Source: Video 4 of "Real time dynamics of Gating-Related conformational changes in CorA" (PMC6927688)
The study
The authors use high-speed atomic force microscopy (HS-AFM) to image single CorA channels, the main magnesium uptake route in bacteria, while changing the Mg2+ concentration. Each channel is built of five identical subunits, and Mg2+ acts both as the ion carried and as a ligand that binds between the subunits on the intracellular side.

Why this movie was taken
It is one of the Mg2+-depletion experiments. Purified wild-type CorA from Thermotoga maritima is packed densely in an artificial lipid membrane on mica; no cells are present. The membrane patch is viewed from above, with the intracellular face of the channels towards the tip. There is no fluorescent marker: colour shows surface height, brighter being higher, over a full range of 5 nm. A printed label gives the Mg2+ concentration, 10 mM in the first frame and 0 mM in the last; Mg2+ is removed during imaging, probably by adding EDTA. Single panel, scan 60 × 40 nm, 0.4 nm per pixel, 1.3 frames per second. Scale bar 10 nm. No clock is printed, and the file contains many repeated frames.

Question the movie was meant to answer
Does the appearance of individual CorA channels depend on Mg2+, and if so, how and when?

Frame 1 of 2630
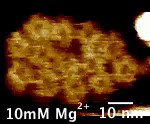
Each CorA channel here is a ring of five identical subunits, with its large intracellular domains facing the tip. The patch holds roughly a dozen, packed tightly in the lipid. In a bacterium, Mg2+ enters through the central pore, driven by its electrochemical gradient, and also acts as the feedback signal. Structural work shows that when intracellular Mg2+ is plentiful, ions bridge acidic residues between neighbouring subunits and hold the pentamer symmetric and closed. When Mg2+ is scarce these bridges empty, and cryo-EM shows subunits displaced into asymmetric arrangements. Removing Mg2+ here should show whether single channels lose their regular shape, when, and whether they do so together.

At 10 mM, the sites should be largely occupied, and the channels are probably mostly closed. The clearest ones, at the upper edge and the far tip of the patch, are raised rings about 10 nm across around a shallow central depression, as expected for a pentamer seen end-on. That depression is the wide intracellular mouth; the ion pathway is too narrow for the tip to probe. Several interior channels are less distinct, and five separate subunits cannot be counted reliably, so fivefold symmetry is inferred. The deeper gaps are probably lipid between channels. Height reports shape, not ion flow.

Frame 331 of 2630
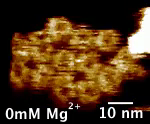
The CorA channels lose their Mg2+ supply in this interval, yet they keep their shape. EDTA, which chelates free Mg2+, is announced at about frame 181, and the label reads 0 mM from about frame 211. After that, rings with a central depression still stand at nearly every site, including the upper, left and lower edges, with the same neighbours as before. Chelation should let ions leave the sites between subunits, but this need not happen at once, and a pentamer may stay near-symmetric while some sites are filled.

Domain heights did become more uneven, but most of that rise, with high spots and streaks at the upper edge and far tip, came before EDTA and did not grow clearly after it. It therefore cannot be a response to Mg2+ loss; tip or force changes are more likely.

The channels jostled at 10 mM and still do, with lipid gaps opening and narrowing between them, so movement alone is not a depletion response.

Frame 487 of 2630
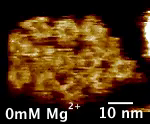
Most CorA channels still hold together as pentamers after this further time without Mg2+, with no patch-wide switch to an irregular form. Separate rings with central depressions stand at the lower left corner, the upper edge and the far tip, and late in the interval rings are clear across much of the patch, some interior channels included. Ring shape at 0 mM is thus close to that at 10 mM.

One side of the patch rose and then levelled again over this interval. Because whole groups of neighbours changed height together and recovered, membrane tilt or tip tracking explains this better than subunits moving within each channel. While that side was high, the far-tip channel briefly stood apart from its neighbours as a complete ring.

Some sites between subunits may still hold Mg2+, or emptied channels may keep a ring-like average shape. One channel takes roughly 0.2 s to scan, so faster subunit motions would appear only as blur or streaks. The patch margin keeps reshaping, as it already did at 10 mM.

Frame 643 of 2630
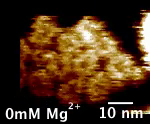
Most CorA channels keep their rings for nearly all of this stretch without Mg2+, and one channel begins to stand out. Rings persisted along the lower edge and at the far tip and lost detail only in the last scans. One upper-edge channel gained a localised high spot on its inner side early on and carried it in most scans afterwards. At the end its middle neighbour shifted inward, opening a notch in the margin.

That high spot is the better candidate for a depletion response: losing ions between subunits could let one intracellular domain swing or tilt upward, breaking the symmetry. A loose particle or the patch's tilt could also produce it. Tilt clearly contributes late, because channels on that side rose as a group while those at the lower left sank and lost ring detail.

The straight left boundary marks the shifted field edge, so channels cut off there have not necessarily dissociated. Asymmetry within pentamers is now plausible but not demonstrated.

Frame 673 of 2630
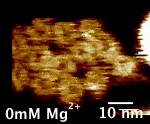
The CorA channels stay assembled without Mg2+, but their ring shapes come and go one by one rather than being lost together. Two neighbours on the upper edge showed rings midway through the interval and are now low and streaky. Channels at the lower edge recovered height, and one there again shows a central depression, while the channel at the far tip is compact and less hollow.

The high spot on the upper edge has faded. It was strongest when that whole side stood high and dropped as the patch levelled, so tilt explains much of its height. This interval is only a few scans long, so a reversible domain movement in that channel is still possible.

The notch in the margin closed and the gap below the upper row changed shape but stayed in place, so channels jostle while keeping their neighbours. The blurred rings could be subunits moving faster than the scan after their bridging ions leave, but whole channels jostling or poor tip tracking would look similar. No lasting conformational switch is established.

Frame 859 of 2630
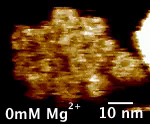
The CorA pentamers can still return to a ring shape after this long without Mg2+, so the blurring noted last time was not a one-way loss of structure. Midway through the interval, rings with central depressions stood at nearly all of about 13 sites, in the same arrangement as at 10 mM. Most then became streaky again, while the channel at the far tip regained a clear, broad ring.

Two channels differ from the rest even when all are sharp. The upper-edge channel with the earlier high spot shows one high side again, and a lower-edge channel near the far tip is crescent-shaped with a high side in many scans. Such one-sided pentamers beside even rings, in a patch that is then nearly level, are what moved intracellular domains would look like once bridging ions leave; attached material is not excluded. At the end, the left and lower-left channels sit low as a group while the upper ones stand high, so tilt may explain their lost detail.

The lipid gap below the upper row widened to about one channel's width and then narrowed as an upper-edge channel came to protrude. Channels probably jostle around fixed neighbours rather than exchange places.

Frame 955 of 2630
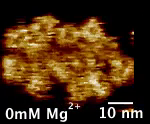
Individual CorA pentamers still survive without Mg2+, but they share one field with lopsided neighbours. A gap beneath the upper row, up to a channel wide, became a shallower, streaky band. Late on, channels on the lower edge separated, leaving a deep notch and a scalloped margin. The patch as a whole did not spread, so this is local jostling through the lipid, of a kind already seen at 10 mM.

The lower-edge channel with the crescent shape became more ring-like partway through, then regained a high side. The far-tip channel went from hollow ring to compact block, and its depression is only partly back. Such reversals in single channels fit pentamers whose subunits shift reversibly once bridging ions leave. However, the high side of the patch moved from the upper to the lower and left channels before levelling, so tilt still confounds height. Rings now stand at the upper edge while the interior is blurred. The far-tip channel is cut by the shifted field edge, not dissociating.

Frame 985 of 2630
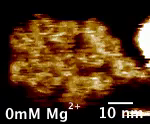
Single CorA channels remain assembled without Mg2+, at the sites they held before. The far-tip pentamer, now in full view, was blurred for most of the interval, then showed a clear ring with one higher side. The left-edge channel also shows a central depression. One-sided height also persists in an upper-edge and a lower-edge channel near the far tip. This fits reversible subunit movements with partly emptied sites, though jostling or tracking could explain the blur. There is still no synchronous switch.

The deep notch between the lower-edge channels persisted at first, then filled as neighbours closed up, and a cleft between upper-edge channels also opened and resealed. The free space is again inside the patch, as one gap beneath the upper row and another beside the far-tip channel, where gaps had been before. Channels thus move by a fraction of their width and return.

The very tall object beside the tip exceeds the 5 nm range and came back into view as the field shifted. It is probably an aggregate or other deposit, not a rising CorA domain.

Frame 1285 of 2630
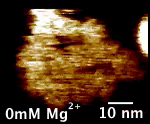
The CorA pentamers lose their rings progressively across this long interval, starting on the side away from the far tip. Early on, several channels were still clear rings. Rings seen at the left edge and lower left became rarer and more blurred, while three channels toward the far tip, on the upper edge, on the lower edge and, later, at the tip itself, stayed in place with a persistently high side. Fewer recognisable rings and lasting one-sided height in single channels is the clearest depletion response so far, as expected if bridging ions leave and intracellular domains shift in one pentamer after another. A worn tip could also blur rings, but would not by itself give lasting height to particular channels.

A cleft nearly split the patch, partly closed and reopened at the upper edge, with the channels on its far side staying grouped.

The sudden loss of nearly all rings in the last scans is a different matter. The upper-edge channels appear far too tall for a domain movement, and this height ends abruptly along one scan line, pointing to deposited material or a tip or tracking disturbance.

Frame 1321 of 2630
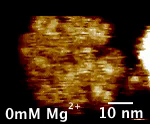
The CorA assembly reorganises here more than at any time before. The excessive height at the upper edge drops, so it was a temporary deposit or tip disturbance, not a domain movement. Its end does not bring the regular rings back: an occasional ring appears on the lower side, but the even rings that once filled the patch are not restored. The far-tip channel, at one site since the start, is gone from it by the end, and the tapered patch has become compact and rounded. A small raised piece now lies beyond the former tip, perhaps a channel that drifted away, though its identity is uncertain.

Compact high spots now stand beside lower regions in several places, including a two-lobed lower-edge channel. This fits asymmetric pentamers whose intracellular domains shift once bridging ions leave. However, regrouping coincides with the disturbance, so the scanning tip may have pushed channels together or harmed them. Individual subunits cannot be traced.

A notch in the left margin deepens and fills, while a cleft opens on the opposite side.

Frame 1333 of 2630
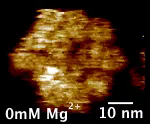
The CorA channels keep shifting quickly without Mg2+, within only a few scans. At the left edge one channel, or a small group, now bulges from the margin above a deep notch. The cleft on the opposite side has closed, leaving low areas inside the patch. Pentamers have probably moved through the lipid as units and carried the free space with them. The upper margin looks taller partly because the shifted field no longer cuts it off, and this shift also removed most of the tall deposit.

Single channels still change shape. The two-lobed lower-edge channel becomes one broad, raised band, and no channel shows a convincing ring. Pentamers whose subunits are freed of bridging ions could look like this, but so could channels that move during the scan.

Next to the notch, a very high spot appears and then broadens. It could be an upturned domain, but the whole left side has risen, so tilt has returned, and a deposit is also possible. Support for asymmetry here is suggestive only.

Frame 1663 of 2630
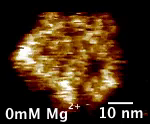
The CorA patch changes state in this interval. For the first part its channels form an unsettled, low-contrast group without rings, with the pattern changing from scan to scan. Then, from about frame 1540 and within roughly 20 file frames, high spots appear at the left margin, the upper edge and the lower edge together, and they stay. Height unevenness rises by about 40% even after overall tilt and bowing are removed, and gaps between channels look deeper. This comes at least 3.5 minutes after EDTA was added.

Because opposite margins rise together, tilt cannot explain the pattern. Intracellular domains shifting upward after their bridging ions leave, in several pentamers at nearly the same time, would do so. A change in the tip or the force would also act on all channels at once, and scans are streakier just after the step, so the cause is open. The left high area is wider than one domain.

The best single candidate is the lower-edge channel beside the internal gap, a lopsided ring with a high outer side. That gap opened as a channel-sized hole and later narrowed. The very high spot beside the left notch soon faded, so it was transient.

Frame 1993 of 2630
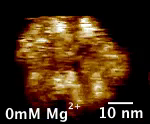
The CorA channels now hold a sustained unevenness, with some pentamers carrying a high side while their neighbours stay low. Compact high spots recur at the left margin, the upper edge and the lower edge for most of the interval, in much the same places. The left one is weak in the last scan, when a second stands on the upper edge, but a single scan does not show that it has gone. High spots on three sides at once are hard to explain by tilt, and their persistence argues against a brief deposit. The extra streakiness that came with the rise in contrast has largely subsided by the end while the unevenness remains, so scan noise alone does not account for it.

A bowed patch could still lift its edges, but midway an interior channel also showed one high lobe above a lower body. Subunits probably tilt outward once bridging ions leave, breaking fivefold symmetry. A ring-like channel at the lower left around then shows that not every pentamer is affected alike.

The internal gap opened to the margin, split into several holes, became a central slit and partly filled. Channels rearrange most in the first half; toward the end the pattern is repeated more closely from scan to scan.

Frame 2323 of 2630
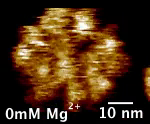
The CorA channels settle into a fixed, uneven arrangement without Mg2+. In the first half the gap at the patch centre still shifts; from about frame 2150 the same high spots, low channels and slit-like gap return scan after scan, far more alike than at any earlier time, 10 mM included. Distorted channels may now hold one shape and one place, instead of flickering and jostling. Channels jammed together, stuck to the support or damaged would also stop moving.

One high spot stays on the upper edge almost throughout, while its neighbour stays lower and at one point looks like a faint ring. The spot is about half a channel wide, so it could be one or two intracellular domains swung upward after bridging ions left. Its persistence argues against scan noise, but something stuck to that channel would look similar.

The left-margin spot broadened into a ridge wider than one channel and then showed two peaks, which fits two raised neighbours better than a single domain. Several interior channels show compact or elongated peaks instead of rings, consistent with asymmetric pentamers, though single subunits remain unresolved. A cleft beside the left group opened and resealed.

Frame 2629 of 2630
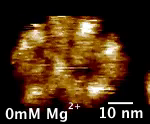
The CorA channels end the movie still assembled without Mg2+ and mostly held in one uneven arrangement, with some standing persistently high beside low neighbours. The upper-edge high spot lasts the whole interval, while the channel beside it stays low and round and briefly shows a central depression. Such contrast between neighbours argues against simple tilt and fits intracellular domains swinging upward in some pentamers after bridging ions leave, although something stuck to the channel is not excluded.

The left-margin ridge repeatedly resolves into two spots, so two adjacent distorted channels are likely. High spots sit mostly around the margin, where channels may have more room to splay, but a bowed patch would also raise its rim.

The central slit stays open for more than half the interval; then it fills and a crescent-shaped gap opens nearer the lower edge. Packing is thus slow rather than frozen.

Overall, rings were lost channel by channel over a long stretch, and the strong, lasting unevenness came later, at several places together. Mg2+ is not restored here to test reversal.

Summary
CorA is a homopentameric Mg2+ channel. Other structural work shows that Mg2+ bound between its intracellular domains favours a symmetric, closed form, and that a CorA relative in low Mg2+ is strongly asymmetric (PMC4579555); conduction then becomes more likely, which gives feedback control of uptake. I give times as file frames, because repeated frames make elapsed seconds unreliable; the file holds at least about 520 different scans, or 7 minutes.

At 10 mM, about 13 channels were even-height rings in fixed positions. EDTA was added at about frame 181 and the label read 0 mM from 211, yet rings stood at nearly every site as late as 740–800. One upper-edge channel showed a recurring high side from about 490 and a lower-edge channel from about 670. Rings then became steadily rarer up to 1285. Around 1285–1321 a tip disturbance or deposit coincided with a large regrouping, after which regular rings did not return. At about 1540 height unevenness rose within a few scans and stayed, with high spots at several margins. From about 2150 the uneven arrangement was nearly fixed, with a local rearrangement near 2526. The assembly stayed together throughout.

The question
The movie answers partly. CorA's appearance does change after Mg2+ removal: even rings give way to a mixed population with lasting high spots and almost no rings. The change is delayed and comes in two steps. Rings are lost channel by channel, reversibly at first, since they blur and return at 0 mM (740–800, 985). The strong unevenness comes later, at least 3.5 minutes after EDTA, and at several channels nearly together. The likeliest cause is loss of bridging ions, which lets intracellular domains move into asymmetric positions. In the study's other movies, channels held at 10 mM stay even, while at 0 mM high and low channels stand side by side, which supports this. Because the regrouping and the late step could also reflect tip, force or damage, their timing is not secure evidence for Mg2+. Subunits are not resolved, Mg2+ is not restored, and height cannot show whether ions flow. Neutron scattering found no difference in average CorA shape with and without Mg2+ and argues that both forms fluctuate (PMC8865849), so the link from asymmetry to opening is not settled.

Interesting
1. Two channels became lopsided while their neighbours were still clear rings (490–800), and high spots later lay mainly at the patch margin. Each pentamer may lose symmetry on its own, with free edges giving room to splay. Confidence is moderate for the first, low for the margin effect, because a bowed patch also raises its rim. Compare sparse and dense packing, and score channels by neighbour number after levelling each patch.

2. Rings returned at 0 mM beside lopsided channels (740–800, 985). Each pentamer may exchange between near-symmetric and asymmetric states, with residual Mg2+ favouring the former. Confidence is moderate for reversibility, low for mechanism, since channels lacking the intersubunit Mg2+ site can still crystallise in the symmetric form (reported in PMC8865849). Record height over one channel with faster line scans during Mg2+ titration, and use mutants of that site.

3. Channel mobility changed. Channels jostled around fixed neighbours until about 1285, rearranged between 1285 and 1830, then almost stopped by 2150. Distorted pentamers may interlock and hold one shape, or they may be stuck or damaged. Confidence is fairly high for the slowing, low for its cause. Restore Mg2+ at the end: recovery of rings and motion would argue against damage. An unscanned neighbouring patch would test for tip effects.

